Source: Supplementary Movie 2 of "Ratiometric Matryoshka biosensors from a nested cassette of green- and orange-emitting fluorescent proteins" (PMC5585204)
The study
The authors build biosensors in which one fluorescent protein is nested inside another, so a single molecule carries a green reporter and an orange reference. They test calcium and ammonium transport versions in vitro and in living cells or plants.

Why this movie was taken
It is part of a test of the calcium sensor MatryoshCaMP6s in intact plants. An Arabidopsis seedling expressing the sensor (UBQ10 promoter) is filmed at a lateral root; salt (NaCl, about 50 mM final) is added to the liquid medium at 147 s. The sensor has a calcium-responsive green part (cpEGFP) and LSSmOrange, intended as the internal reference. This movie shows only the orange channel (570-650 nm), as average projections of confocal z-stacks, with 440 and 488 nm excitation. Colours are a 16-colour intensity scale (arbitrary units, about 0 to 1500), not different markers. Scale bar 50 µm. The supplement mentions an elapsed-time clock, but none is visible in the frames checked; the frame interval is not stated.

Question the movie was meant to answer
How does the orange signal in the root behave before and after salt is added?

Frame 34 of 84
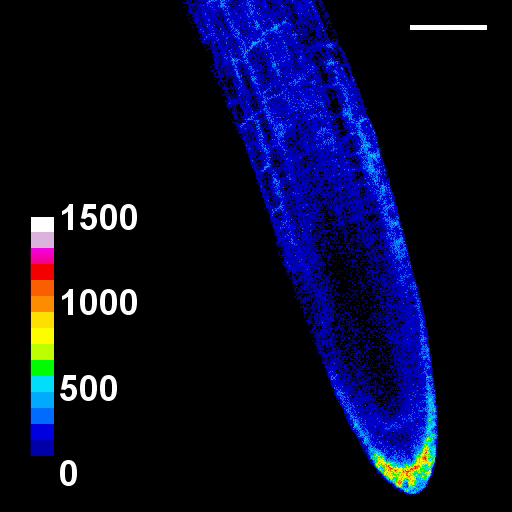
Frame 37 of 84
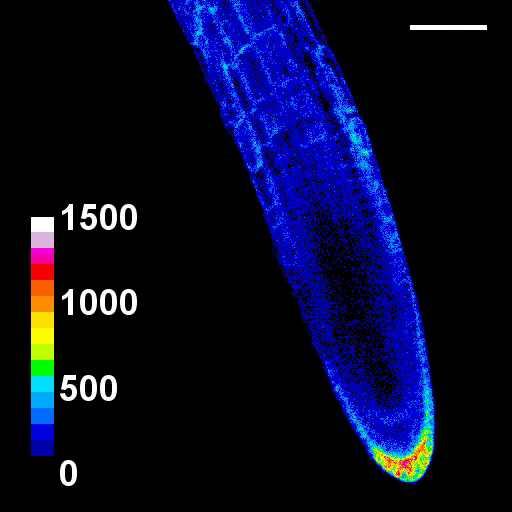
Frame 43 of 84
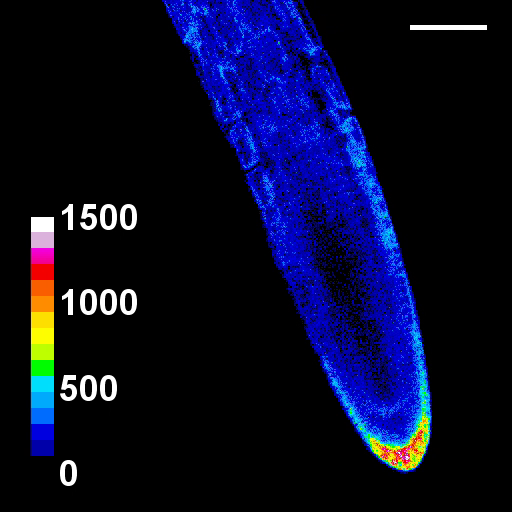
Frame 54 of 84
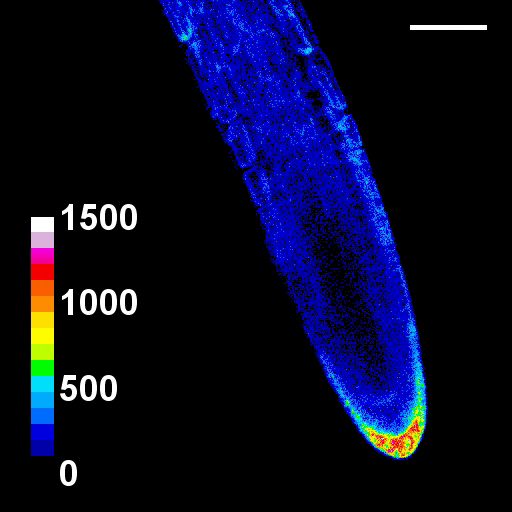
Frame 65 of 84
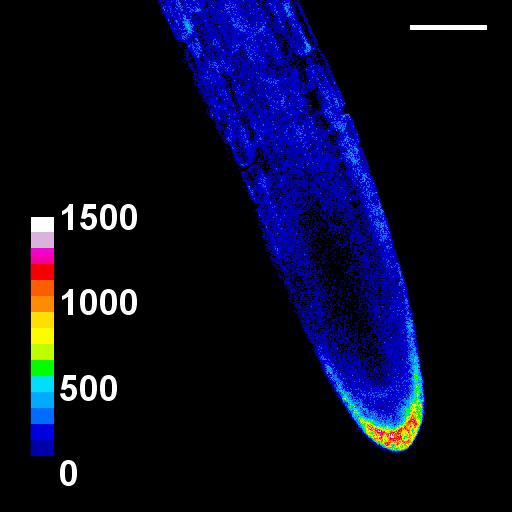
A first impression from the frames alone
The tip region shortens by over a tenth without clear narrowing. The tip draws back steadily after salt, fast at first and then slowing, while the outer-cell gaps hardly move lengthwise after about frame 43. My notes put the tip retraction at about 30 µm and the shortening at 11-13%. This is large for about 50 mM NaCl and involves the small-celled region, which is usually less vacuolated. Elastic wall recoil that is mainly lengthwise is a plausible explanation (inference). It would make the young region a readout of axial wall strain held by turgor. Tilt out of plane is an alternative.

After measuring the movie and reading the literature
Salt shortens one root tip, barely thins it
In the one root filmed, within about three and a half minutes of adding salt the last 300 micrometres shortened by about a tenth while its width fell by only about two percent, as if the tissue had been held stretched lengthwise by water pressure; that cause was not tested.

First the limits: this is one salt event in one root. Washout, mannitol, 3D wall imaging and a second root would be needed to call the change elastic or general, and none can be run on these files.

What is seen is sound. When salt arrived, the tip drew back about 32 µm while tissue 300 µm behind it hardly moved lengthwise and a debris particle beside the root stayed put. Of 1294 overlapping lengthwise point pairs between 60 and 300 µm, 1275 shortened, median 9.5%; across the root 464 of 654 shortened, median 2.1%. A rotation-free fit gives -9.0% along and -2.0% across, against +0.17% and -0.19% before salt. Direct matching of frames 33 and 84 gives -6 to -18%, and the mask narrows at 6 of 7 material points, by at most 2.3%. So 'without clear narrowing' is nearly right.

Some measurements are less kind. The left third narrows while the right third widens, suggesting slight roll or shear, so the local radial values are uncertain. Direct matching cannot resolve the radial change. Confocal green tracking failed over most of the root and its pooled value, -5.9%, was lower. Cap strain ranges from -8 to -20% by method and side.

Tilt is a weak rival: 9% needs about 24 degrees. Fine contrast fell 20-23% in all five zones rather than worsening toward the tip, although tissue darkening also affects that test. Cover-slip or glue restraint of the width remains possible.

The cause is inferred. Gaps between retracted protoplasts in outer cells and meristem darkening favour water loss. Walls reinforced around the circumference would then release mainly lengthwise strain, as shown for isolated BY-2 cells, which shorten 5-8% with much less radial change. The nominal 50 mM is an estimated final concentration; a higher local dose is likely enough that the size of the effect should not be called surprising.

What may be new is regional: at frame 38 the meristem had shortened 1.4%, the cap 6.7% and the transition region 6.1%, with non-overlapping bootstrap ranges. Salt access or water transport could explain the delay equally well.

The source paper shows the displaced tip in Fig. 3d without measuring it; Supplementary Fig. 7 shows other seedlings only before salt. My verdict: a confirmed observation in one root, a plausible but untested mechanism, and a new tissue setting for a known osmotic effect.

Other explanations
1. Out-of-plane tilt: 9% needs about 24 degrees, roughly 100 µm of depth over 240 µm (calculation). Focus test: fine contrast fell almost equally in all five zones (21, 22, 23, 20, 21%), between the effect of a 0.5 px blur (-11%) and a 1 px blur (-38%); tilt hinged at the base predicts progressively worse focus to the tip. This speaks against large tilt, but darkening and scattering also change contrast, so not decisive. About 5% as main cause; a few degrees would add about 1%.
2. Roll about the root axis or shear: left side converges and right side diverges in the tracked plane. Probably present; alters local radial values but does not by itself shorten the axis. The mask outline, less sensitive to it, still gives -2.3 to +0.2%.
3. Sliding, drift, bending: debris beside the root moved -0.1, 1.0 px; rigid fit correlates 0.08-0.29 versus 0.42-0.54 for the deformed fit, in 5 of 5 zones. Rotation of 3-8 degrees is real and removed. Rejected as full explanation.
4. Brightness or threshold artefact: brightfield tracks do not use fluorescence. Rejected.
5. Cover slip or glue holding the width: not excluded, about 20%.
6. Active, calcium-driven contraction: shortening continues while calcium falls. Not needed, about 5%.
7. Viscoelastic or irreversible collapse: not distinguishable without washout.

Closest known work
Nearest opened: PMC4449541. Isolated tobacco BY-2 cells plasmolysed in 0.55 M mannitol shorten 4.8% (n=39, from 0.2 M mannitol) or 8.2% (n=29, from water) lengthwise, with considerably less circumferential shrinkage, attributed to walls stiffer around the cell. Same sign, size and anisotropy. Left as new here: an intact root tip, zone by zone, with timing, in one root.
PMC7915054 (passages opened): osmotic stress in Arabidopsis roots over days; no minute-scale strain seen in those passages.
PMC6143341 (passages opened): hypocotyl plasmolysed for AFM; no root shrinkage seen in those passages.
PMC4844282: plasmolysis review, title and abstract only. PMC5894116 (FERONIA, salt): not openable.
Ten title/abstract searches found no minute-scale axial-versus-radial map of a root meristem; older plant-water-relations work is largely outside that search.

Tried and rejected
Green-channel tracking failed as an independent check: 122 of 500 points closed; 10 cap points gave a meaningless -58%, 2 points at 60-180 µm gave -2.6 / -1.8%, and the pooled 60-300 µm fit gave -5.9 / -2.1%, lower than brightfield; only the proximal 180-300 µm was well sampled, -7.0 / -2.0% from 86 points. Direct matching favoured +3% radial at 3 of 5 sites, 0 at one and -3 at one, on a coarse 3% grid, and its correlation advantage over zero strain was small at 160 and 210 µm (0.58 vs 0.54; 0.59 vs 0.56). Fixed-distance width from the tip rose slightly, because it samples wider tissue after shortening. Several background control points locked onto moving patches or edges and were not used. Radial block strain differed left to right.

